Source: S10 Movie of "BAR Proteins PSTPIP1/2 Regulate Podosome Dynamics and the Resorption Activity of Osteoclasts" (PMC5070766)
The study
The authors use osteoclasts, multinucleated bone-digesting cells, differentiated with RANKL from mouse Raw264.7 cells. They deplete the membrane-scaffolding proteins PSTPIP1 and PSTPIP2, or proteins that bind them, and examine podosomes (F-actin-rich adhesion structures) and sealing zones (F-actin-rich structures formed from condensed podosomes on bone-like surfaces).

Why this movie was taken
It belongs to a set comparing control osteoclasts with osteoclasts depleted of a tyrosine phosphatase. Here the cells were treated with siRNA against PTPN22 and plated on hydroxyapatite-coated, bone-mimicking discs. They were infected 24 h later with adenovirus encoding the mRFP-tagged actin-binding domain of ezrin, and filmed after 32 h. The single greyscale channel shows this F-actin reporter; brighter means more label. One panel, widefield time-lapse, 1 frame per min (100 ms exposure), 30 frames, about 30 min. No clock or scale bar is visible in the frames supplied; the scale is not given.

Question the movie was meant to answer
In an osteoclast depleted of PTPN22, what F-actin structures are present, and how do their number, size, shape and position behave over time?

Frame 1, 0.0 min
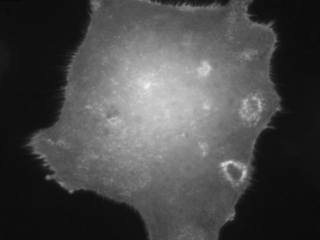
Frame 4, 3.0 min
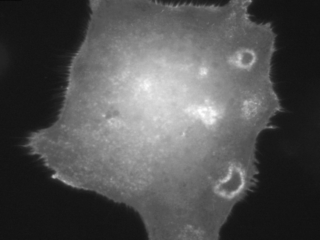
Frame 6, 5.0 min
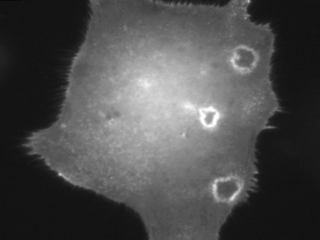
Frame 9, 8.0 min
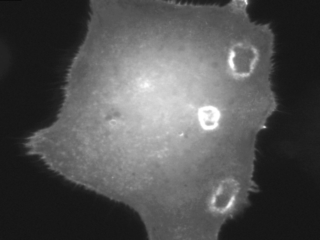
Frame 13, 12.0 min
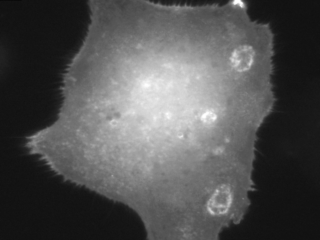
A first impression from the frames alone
Actin crossing a ring does not always kill it: the same kind of bar can become a new wall. Seen: at 1-2 min a bar of actin crosses the marginal ring, yet by 3 min the ring is whole again, shifted and kidney-shaped. At 12-14 min a similar bar becomes the wall of a smaller ring, which then infills and breaks up. In the upper ring at 9-11 min actin spreads from the inward wall and a smaller ring closes. In the middle ring at 8-11 min the infill is followed by collapse. Inference: infilling may be the start of a new wall inside the old one, and survival may depend on whether growth outside the new wall continues. This refines the notes' idea that central actin heralds collapse. It resembles an excitable system in which the cleared centre recovers and can be reinvaded, but only a handful of cases exist.

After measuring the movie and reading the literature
New actin walls inside osteoclast adhesion rings
In one filmed bone-digesting cell, actin entered the cleared middle of an adhesion ring five times in three rings: twice, both in the same ring, it became a new wall and the ring moved on, and three times the ring shrank and broke up.

What cannot be tested comes first. Nothing here shows the cause: one actin reporter, widefield, one frame a minute, and S4 Fig, which plots this experiment, is not among the supplied files. The first reader's proposed rule, that a ring survives infilling if its outer side keeps growing, is at best a correlation in five events.

Osteoclast sealing zones are rings of packed podosomes. The paper repeats the usual account of assembly at the outer rim and disassembly at the inner rim. In this cell, actin also appeared on the lumen side five times in three rings.

Two events, both in the lower ring, ended with the ring intact. At frame 3 a new bar stands about 8 px inside the fading old wall, with a trough between; by frame 4 only the inner one remains. The lower half of the bar is just the existing wall, so it does not bisect the ring. The opposite rim gained 104 and 227 px in those frames. A second invasion at frames 8-9 had the same outcome, with gains of 113 and 100 px, although the latter falls to 54 px at a stricter threshold.

Three events, one per ring, ended in loss. In the lower ring at frames 12-14, 80, 95 and 63 px were filled inside while 15, 0 and 0 px were added outside. The upper ring did the same from frame 10, passing through a smaller ring; the middle ring filled and shrank, but it is partly saturated. The upper ring was still gaining 65 px at frame 9, so growth stopped only as infill began.

Two of five other movies repeat the replacement wall, in one ring each: SHIP2-depleted S13 (frames 10-13) and control S6 (frames 21-27). So PTPN22 loss is not required; its effect on frequency was not tested. In control S1 a tongue became a separate patch and the ring broke up, which is not a repeat. S9 was untestable and S11 unscored. The S6 ring speaks against the growth rule, because its clear centre persisted with little movement opposite. Automated scoring failed in S13 and S6, so that evidence is visual.

Local restart of podosome assembly on the lumen side fits best; wave reversal is an inference. Sliding explains part of the early bar. Sealing zones have already been likened to direction-changing actin waves, and reversal is established in Dictyostelium. What remains is a small descriptive case: a second wall inside a ring, with two outcomes.

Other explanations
1) Sliding of the old inward wall, unresolved at 1 min. For: rows 174-179 show a continuous wall. Against: at rows 164-168 two walls coexist in frame 3; in S13 frames 11-12 and S6 frame 22 the old wall is visible outside the new one. About 0.2 as the whole explanation; contributes in part.
2) Dorsal or ruffled-border actin above the ring. For: widefield cannot exclude it; Fig 1 profiles show some actin inside sealing zones. Against: bars have the granular texture of walls and then become walls. About 0.1; the deciding z-section or TIRF test cannot be run.
3) Ring fission with loss of one daughter. For: at frame 11 a bar divides the upper ring's lumen and the lower part is lost. Against: no two viable daughters in the scored rings. About 0.1-0.15.
4) Focus, drift, spliced frames: against, a check. Below 0.03.
5) PTPN22-specific effect: replacement also seen in one control ring (S6) and one SHIP2-depleted ring (S13), so not required. Whether PTPN22 loss changes its frequency was not tested.

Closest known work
Nearest opened: PMC5979552 (passages), review: osteoclast actin assembly in sealing zones is highly dynamic with fusion and fission, and is likened to Dictyostelium actin waves that change direction. Same: system and general idea. What is left as new: only the described sequence, a second wall inside a ring while the old one fades, with two outcomes; no mechanism.
PMC2851664 (opened, passages): circular Dictyostelium actin waves reverse, so enclosed and external areas reciprocally grow and shrink; bistable trigger waves discussed. Same kind of behaviour; different cell and structure.
PMC5765046 (opened, passages): concave podosome rosettes in Src-transformed fibroblasts divide or disassemble. Same: alternative fates; differs: daughters form, contractility invoked.
PMC12111861 (opened, passages): podosome rosettes expand and shrink with oscillation periods of 4 and 2 min; no replacement walls in the passages read.
PMC5481797 (abstract in search only): circular dorsal ruffles as expanding and contracting bistable fronts; dorsal, not adhesive.
PMC3199247, PMC3206032 (search abstracts only): phosphoinositide-actin state transitions; adhesive ventral F-actin waves.

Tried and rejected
Outside/inside scoring in S13 and S6: rings open under the threshold and lumens are badly underestimated (18 px at S13 frame 12 where a large clear lumen is visible; an apparent 321 px outward jump at S6 frame 23 when the footprint reopens). These numbers are not used either way; evidence there is visual. Outer growth as a general requirement for survival: not upheld (S6 frames 21-30; threshold-18 value 54 px). PTPN22 as a required cause: rejected. S1 as a repeat: withdrawn under the strict definition. Excitability or refractory time: untestable here. A bar fully bisecting the lower ring at 1-2 min: not confirmed.

